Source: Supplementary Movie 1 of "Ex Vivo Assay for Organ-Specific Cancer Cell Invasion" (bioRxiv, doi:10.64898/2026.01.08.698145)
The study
The authors strip the cells from mouse lung, liver and intestine with a mild detergent, cut the remaining extracellular matrix into 500 µm slices, place the slices in microfluidic channels, add human cancer cells and study how the cells interact with each organ's matrix.

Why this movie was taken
It is the live-imaging part of the comparison of two human breast cancer cell lines on lung matrix, without fixation or staining. Left panel: MCF7 cells; right panel: MDA-MB-231 cells, each on a slice of decellularized mouse lung. Green: GFP in the cancer cells. Grey: phase contrast, showing the decellularized tissue. The cells were given 24 h on the slices before filming on an inverted epifluorescence (not confocal) microscope, one image every 10 min for 15 h (91 frames). No clock is printed. Scale bars 50 µm. Some tissue autofluorescence is expected.

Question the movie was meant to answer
How do cells of each line associate with the lung scaffold, where are they relative to its surface, and does this change over the filming period?

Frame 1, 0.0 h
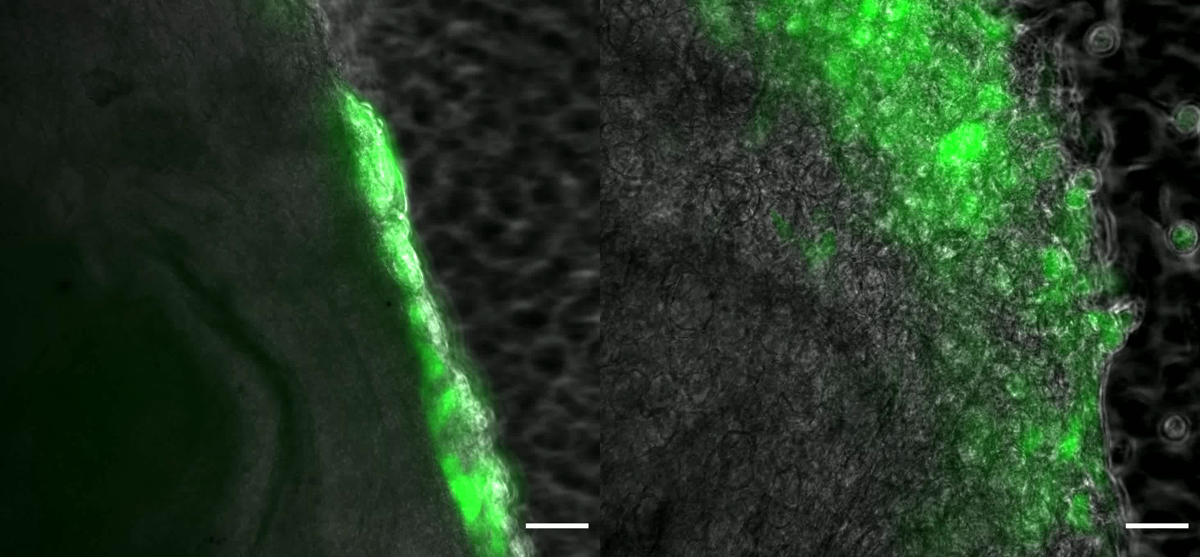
Each slice is lung without its living cells: a scaffold of collagens, elastin and laminin-rich basement membrane, so the cancer cells are the only living actors. They can grip it through integrins, pull on it with actomyosin, squeeze through its pores or digest it with proteases. The two lines are known to do this differently. MCF7 is luminal and keeps E-cadherin junctions, which favour cohesive sheets; MDA-MB-231 lacks E-cadherin and usually invades as single cells [PMC6875428]. The film asks whether these habits determine who stays on the surface and who enters.

After 24 h of contact the lines already differ. MCF7 cells line the scaffold's edge as a continuous, cobbled band some 25–45 µm thick, with a smooth outer contour and no distinct cells deeper; the faint diffuse glow inside the slice is probably autofluorescence. MDA-MB-231 signal instead spreads patchily back from the edge, about 130 µm in the lower part and 260 µm in the upper, with isolated cells beyond the main patch, while a few rounded cells sit at the margin and others remain off the tissue in the channel. This suggests infiltration, but epifluorescence sums over depth, so cells lying on the slice's upper or lower face could look the same. The spread also arose before filming, perhaps partly from seeding; movement must come from later frames.

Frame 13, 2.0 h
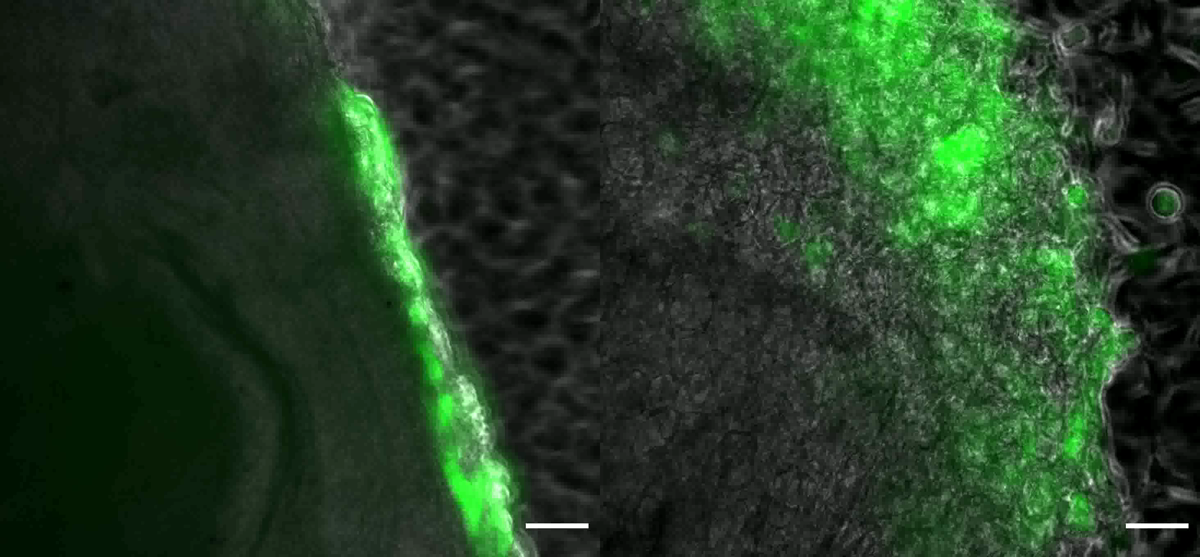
The MDA-MB-231 cells are proliferating on arrival: a spherical cell in the channel elongates at 0.2 h and is cleft into two equal, abutting bodies by 0.3 h, the shape and speed of cytokinesis, with no second cell approaching. At the margin, one rounded GFP-positive cell flattens and becomes flush with the scaffold, and the small cell cluster jutting from the edge lower down becomes less prominent. Both probably reflect integrin adhesion and actomyosin contraction drawing cells against the matrix, though sinking out of focus would look similar. Another rounded channel cell moves some 35 µm toward the slice in the first hour, then partly back, so this is wandering rather than directed recruitment; elongated neighbours show that others have spread there.

Deeper, the bright patch and the isolated cells behind it keep their places. GFP over this slice rises by roughly a sixth, which could be reporter accumulation or cells coming into focus; no cell is seen to advance.

The MCF7 band stays anchored, but its cobbled outline smooths and its middle narrows from about 35 to 30 µm. Strong cell–cell and cell–matrix adhesion could flatten a cohesive sheet this way; no cell visibly leaves it for the interior.

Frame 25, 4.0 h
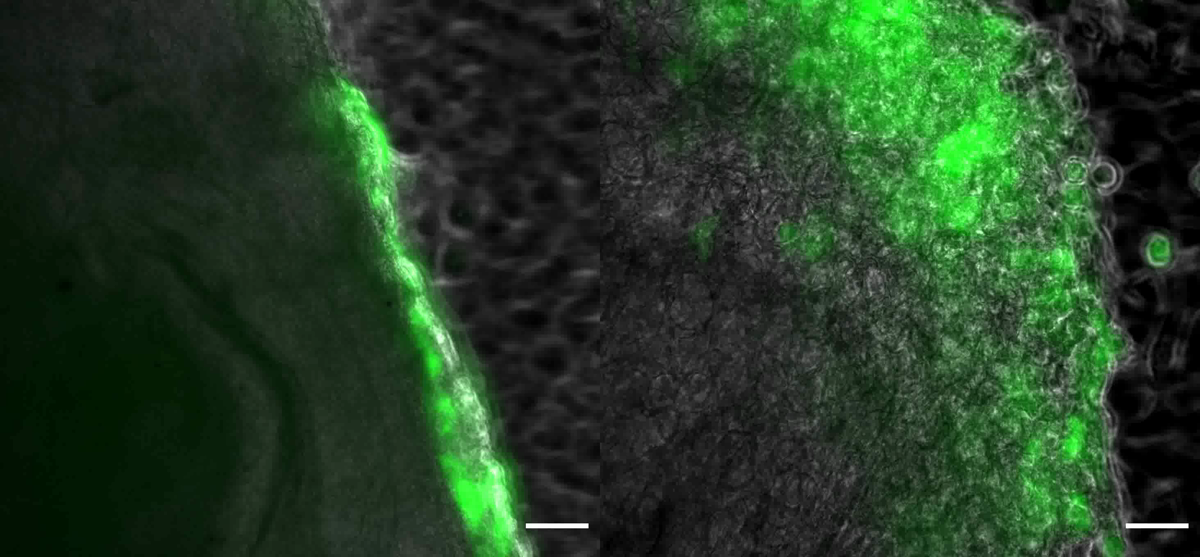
One MDA-MB-231 cell now appears to leave the main patch and move deeper. A tongue of GFP protrudes from the patch's inner border from 2.8 h, thins into a streak at 3.3–3.5 h, and a separate spot stands some 35 µm farther from the edge by 3.7 h. Elongation followed by release of the rear is how a mesenchymal-like cell steps through or over matrix; the half-hour step is quick, and its depth is unknown. A second isolated signal farther in also becomes clearer. The patch itself holds.

Near the channel, cells keep switching between spread and rounded states. A dim, out-of-focus channel cell becomes compact and bright within about 20 minutes near 3.5–3.7 h, and an elongated cell against the margin rounds up by 3.3 h; two rounded bodies sit there side by side at 4.0 h. Mitotic rounding, which dismantles adhesions, could explain this, as could detachment. The earlier channel wanderer drifts away from the slice, and the jutting cluster flattens further.

The upper MCF7 band thins further while staying continuous, and its upper end begins to creep along the edge, by about 8 µm, consistent with cohesive spreading. Faint structures with very weak GFP appear on its channel side, possibly thin, spread cells; none enters the matrix.

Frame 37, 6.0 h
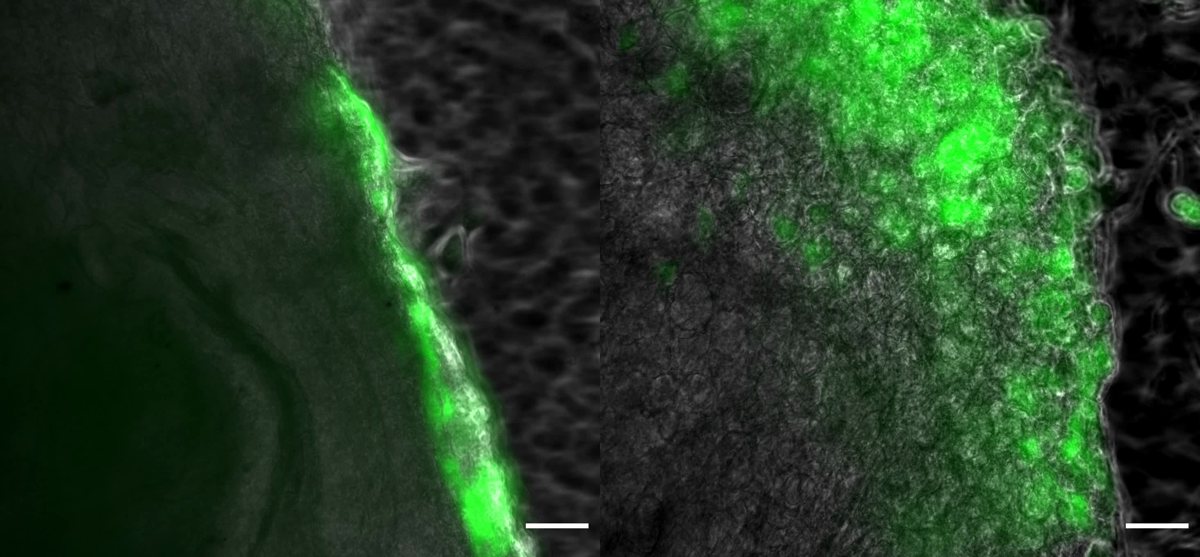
The MDA-MB-231 cells are both dividing and moving deeper over the scaffold. The channel cell that rounded near 3.7 h stays spherical until 5.3 h while drifting outward, elongates at 5.5 h and is cleft into two equal, abutting bodies by 5.7 h. Rounding, elongation and cleavage in this order, with no second cell approaching, identify a division. At the margin, the outer rounded body collapses from about 4.7 h, and long, thin processes then reach from there into the channel, so it probably respread rather than died; its rounded neighbours stay put.

Deeper, an isolated signal stretches from 5.2 h and splits: a dim part remains while another ends about 40 µm away by 6.0 h, some 30 µm of that directed away from the edge. One cell may be leaving a neighbour, or daughters separating; the depth is unknown. The main patch holds.

The upper end of the MCF7 band creeps another 10 µm along the edge, its fastest spell at about 5 µm/h. A diffuse glow behind this end brightens across roughly 50 µm of scaffold while tissue beside the middle barely changes, so out-of-focus MCF7 cells may lie on the slice's face or within it; none is resolved. The angular structure beside the band sharpens and carries weak GFP, favouring a thin, spread MCF7 cell.

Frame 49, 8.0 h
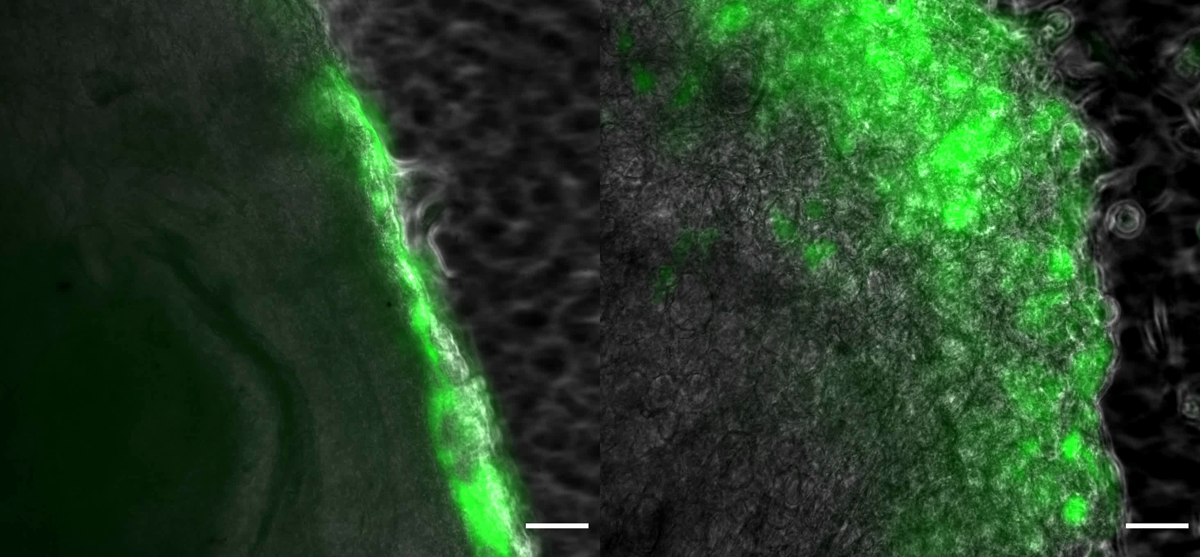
The MDA-MB-231 cells keep turning over their adhesions, and one deep cell takes another inward step. Beyond the patch's inner border, a cell lies stretched from about 6.7 h with a faint leading tail reaching away from the edge; at 7.7–7.8 h its body shrinks abruptly while a compact, brighter body appears some 20 µm deeper. The GFP lost from one roughly matches that gained by the other, so the cell probably pulled its rear forward into the tail; splitting from the dim signal nearby is less likely because that signal does not weaken. The cell that stepped inward before 6 h stays near its new place, and the main patch holds, so this is single-cell motility rather than a front.

At the upper margin, rounded cells lose their distinct outlines and the contour smooths, probably by spreading. In the channel, the two daughters of the earlier division drift out of view. A spread cell near the slice rounds up between 7.3 and 7.7 h, through mitosis or detachment.

The MCF7 band stays cohesive at the edge, with a rounded bulge now clearer in its lower part, and its upper end keeps creeping along the edge more slowly. The weakly GFP-positive structure beside it expands by about 6.3 h, then draws back toward the band by 8 h, which supports a living, contractile cell.

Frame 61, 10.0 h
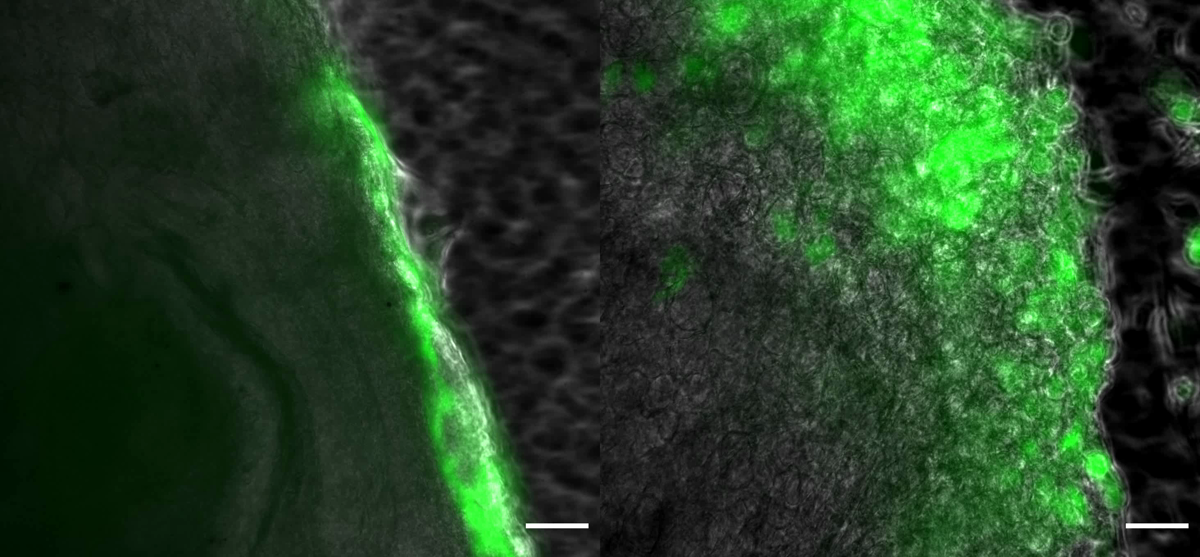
The scaffold now captures a cell from the channel, the clearest recruitment so far. The rounded, weakly fluorescent MDA-MB-231 cell beside the margin at 8.0 h sends out processes at 8.2–8.3 h, lies against the edge by 8.5 h and flattens along it over the next hour. This is the sequence expected when integrin contacts form and actin-driven spreading follows, and it tempers the earlier view that channel cells only wander. Other GFP-bright cells come into view farther out in the channel. Lower on the margin, a bright rounded cell appears by 9.5–9.7 h as the one just inside it loses its compact shape, so adhesion there remains labile.

Deeper, the main patch holds. Farthest from the edge, the dim signal shifts some 25 µm, mainly parallel to the edge, so it is probably a second motile cell. Two nearby faint signals gather into one elongated patch. Neither adds a general inward advance.

The MCF7 band is also proliferating. A GFP-positive cell on its channel side rounds up by 8.2 h, is cleft into two equal bodies by 8.7 h, and both flatten back against the band by 9.3 h. This is probably a division, the daughters rejoining the sheet rather than leaving it. The spread, weakly fluorescent cell just above it remains separate and then reshapes into angular processes.

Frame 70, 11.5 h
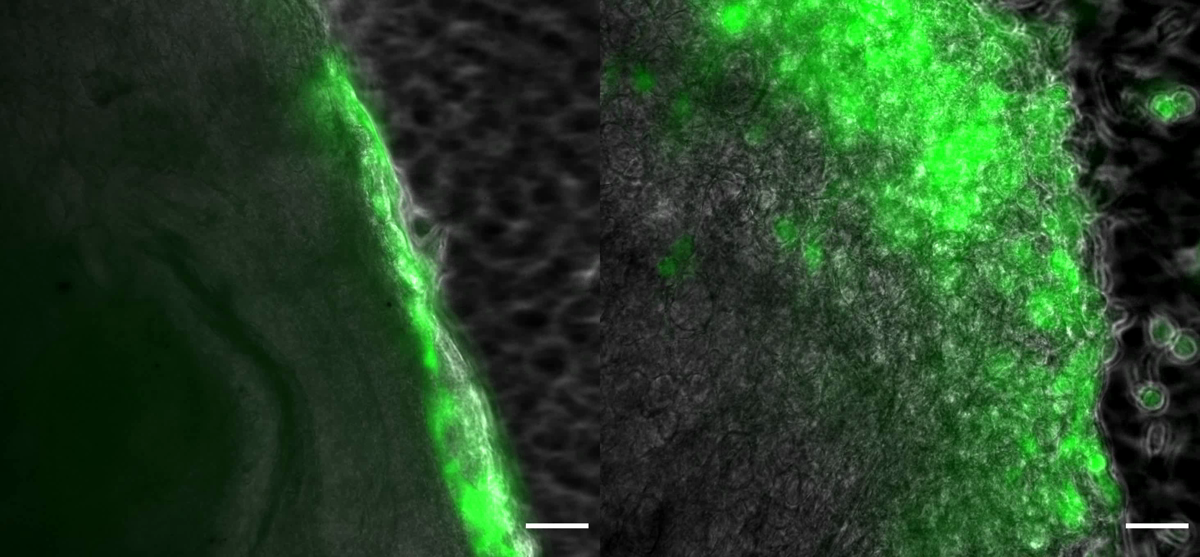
The MDA-MB-231 cells near the scaffold again loosen their hold instead of moving inward together. In the channel, a round cell stands beside a spread one from about 10.3 h; the spread cell draws in its flat outline step by step and is nearly as compact as its neighbour by 11.5 h. Both are present throughout, so this is a cell retracting and rounding against another, not a division. Just inside the margin, one bright cell elongates along the edge while another, some 50 µm in, becomes rounder and brighter. The bright round cell lower on the margin shrinks from view after 11.0 h, by flattening or leaving focus.

Deeper, the main patch holds its place. Near its inner border, one faint cell shifts about 35–40 µm, mostly parallel to the edge, and dims: motility without directed invasion. The most distant compact cell stays still.

The MCF7 band stays at the surface, its upper end still edging slowly along the scaffold. Its weakly fluorescent neighbour withdraws its upper process toward the band, and no cell visibly enters the matrix.

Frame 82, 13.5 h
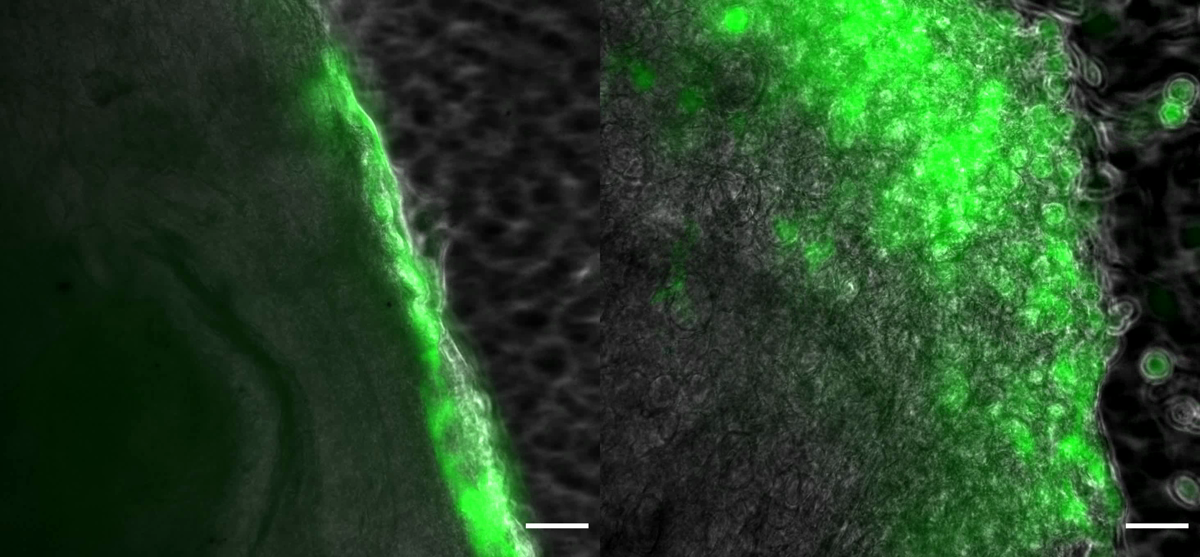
An MDA-MB-231 cell divides while attached at the scaffold margin. It rounds out of the edge by 11.8 h, stays spherical until 13.0 h, and at 13.2–13.3 h is crossed by a bright cleft into two similar abutting bodies; by 13.5 h the pair is spreading and irregular. Rounding for a little over an hour followed by an even cleft fits mitosis better than blebbing, although the chromosomes are not labelled. Division here would add cells to the scaffold without any being recruited. Just inside the margin, another GFP-positive cell swells into a distinct sphere by 12.5 h and remains round, while the bright cell noted as rounding at 11.5 h loses its compact shape, probably by respreading. In the channel, the two neighbours of the lower pair part by 13.2 h, and one stays round.

Deeper, the main patch holds its place. The faint signal farthest in on the lower side lengthens into a streak parallel to the edge, probably by elongation of one or two cells, with no inward gain.

The MCF7 band keeps its place at the edge. Its weakly fluorescent neighbour expands, then narrows into thin processes, still actively changing shape.

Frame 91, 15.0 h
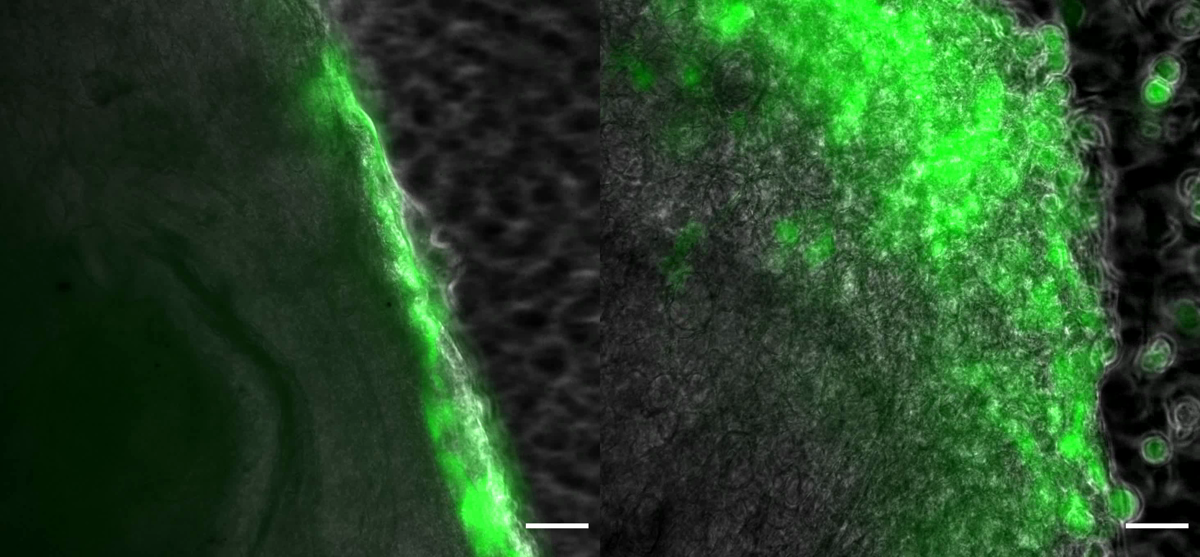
The MDA-MB-231 cells end the film still dividing and changing their grip near the surface. In the channel, a cell that was spherical at 13.5 h turns angular by 13.7 h, shows a cleft at 13.8 h and then carries two to three lobes until about 14.8 h. This could be an abnormal division, since extra centrosomes are common in this line [PMC12121739], or a division or stressed cell with blebbing; unlike the earlier even cleavages, it does not resolve into two equal daughters. At the margin, the pair left by the previous division flattens flush with the scaffold by 14.0 h, as daughters do when they respread. Meanwhile, rounded cells bulge from the upper margin and one lower down. Another channel cell drifts about 20 µm toward the slice without touching it.

Deeper, the main patch keeps its place and the faint streak regathers. GFP over this slice is now nearly twice its starting level and its faint inner border lies deeper. Stationary deep cells have also about doubled in brightness, so reporter accumulation or focus explains part of this; single cells stepped inward, but no coherent front is resolved, and depth remains unknown.

The MCF7 band ends as a cohesive surface layer, thinner above, slightly thicker below and longer along the edge, consistent with strong cell–cell adhesion. Its weakly fluorescent neighbour retracts its long process and rounds into lobes.

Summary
The decellularized lung is a passive scaffold, so the cancer cells produce the changes. MCF7 cells form a cohesive band along its edge from 0.0 to 15.0 h. The upper band thins from about 35 to 25 µm, mostly by 4 h, the lower part thickens slightly, and the upper end creeps roughly 40 µm along the edge, fastest at 3–6 h. One cell on the band probably divides at 8.2–8.7 h and its daughters flatten back. E-cadherin adhesion, known in this line [PMC6875428], would explain such cohesion.

MDA-MB-231 cells already occupy a patchy zone 130–260 µm back from the edge at 0.0 h. Near the surface they round up and respread; one channel cell reaches the margin by 8.5 h and flattens onto it. Spheres elongate or cleave into two equal bodies at 0.2–0.3, 5.5–5.7 and 13.2–13.3 h, good evidence of division. The main patch stays in place, while single cells step about 20–35 µm away from the edge (3.2–3.7, 5.2–6.0 and 7.7–7.8 h), and a few signals lie deeper at 8–15 h than any at the start. GFP over this slice nearly doubles, against about a fifth for MCF7.

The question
The movie answers partly. MCF7 cells associate as a continuous layer at the visible edge, with no resolved cell leaving it for the interior. However, a diffuse glow grows behind its advancing upper end across some 50 µm, so out-of-focus cells on or under the surface cannot be excluded. MDA-MB-231 cells occupy both the margin and a wide area behind it from the first frame, so most of this difference arose before filming. Over 15 h their GFP extends deeper, but stationary cells brighten about twofold too, so movement, division, reporter accumulation and focus cannot be separated; only the single-cell steps are direct evidence of motion. Lateral position is clear, but depth is not: epifluorescence cannot separate cells inside the matrix from cells on its upper or lower face. The study's 3D rendering of MDA-MB-231 in lung shows cells among the fibres as well as a surface layer, but it cannot date entry here. Each line is shown on one slice.

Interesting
1. The MCF7 band lengthens along the edge as its upper part thins, at about 2.5 µm/h on average. The cells may prefer wetting the surface to entering it. I am fairly confident of the lengthening, less of the cause, since cells could also enter focus. Nuclear tracking in confocal stacks, with E-cadherin or integrin β1 blocked, would test it.

2. MDA-MB-231 cells divide in the channel and at the margin, and deep cells advance by stretching and then pulling in the rear. Population growth and motility may therefore both enlarge the occupied zone. The divisions are well supported; their share of the twofold GFP rise is unknown. A nuclear reporter with confocal depth, with and without a division block, would separate growth from invasion.

3. A thin body beside the MCF7 band extends and retracts processes, then rounds by 15.0 h. It carries weak but measurable GFP, so it is most likely a dim or out-of-focus MCF7 cell rather than a cell left from the lung. Human-specific nuclear staining would settle this; if such dim cells are common, GFP undercounts the population.

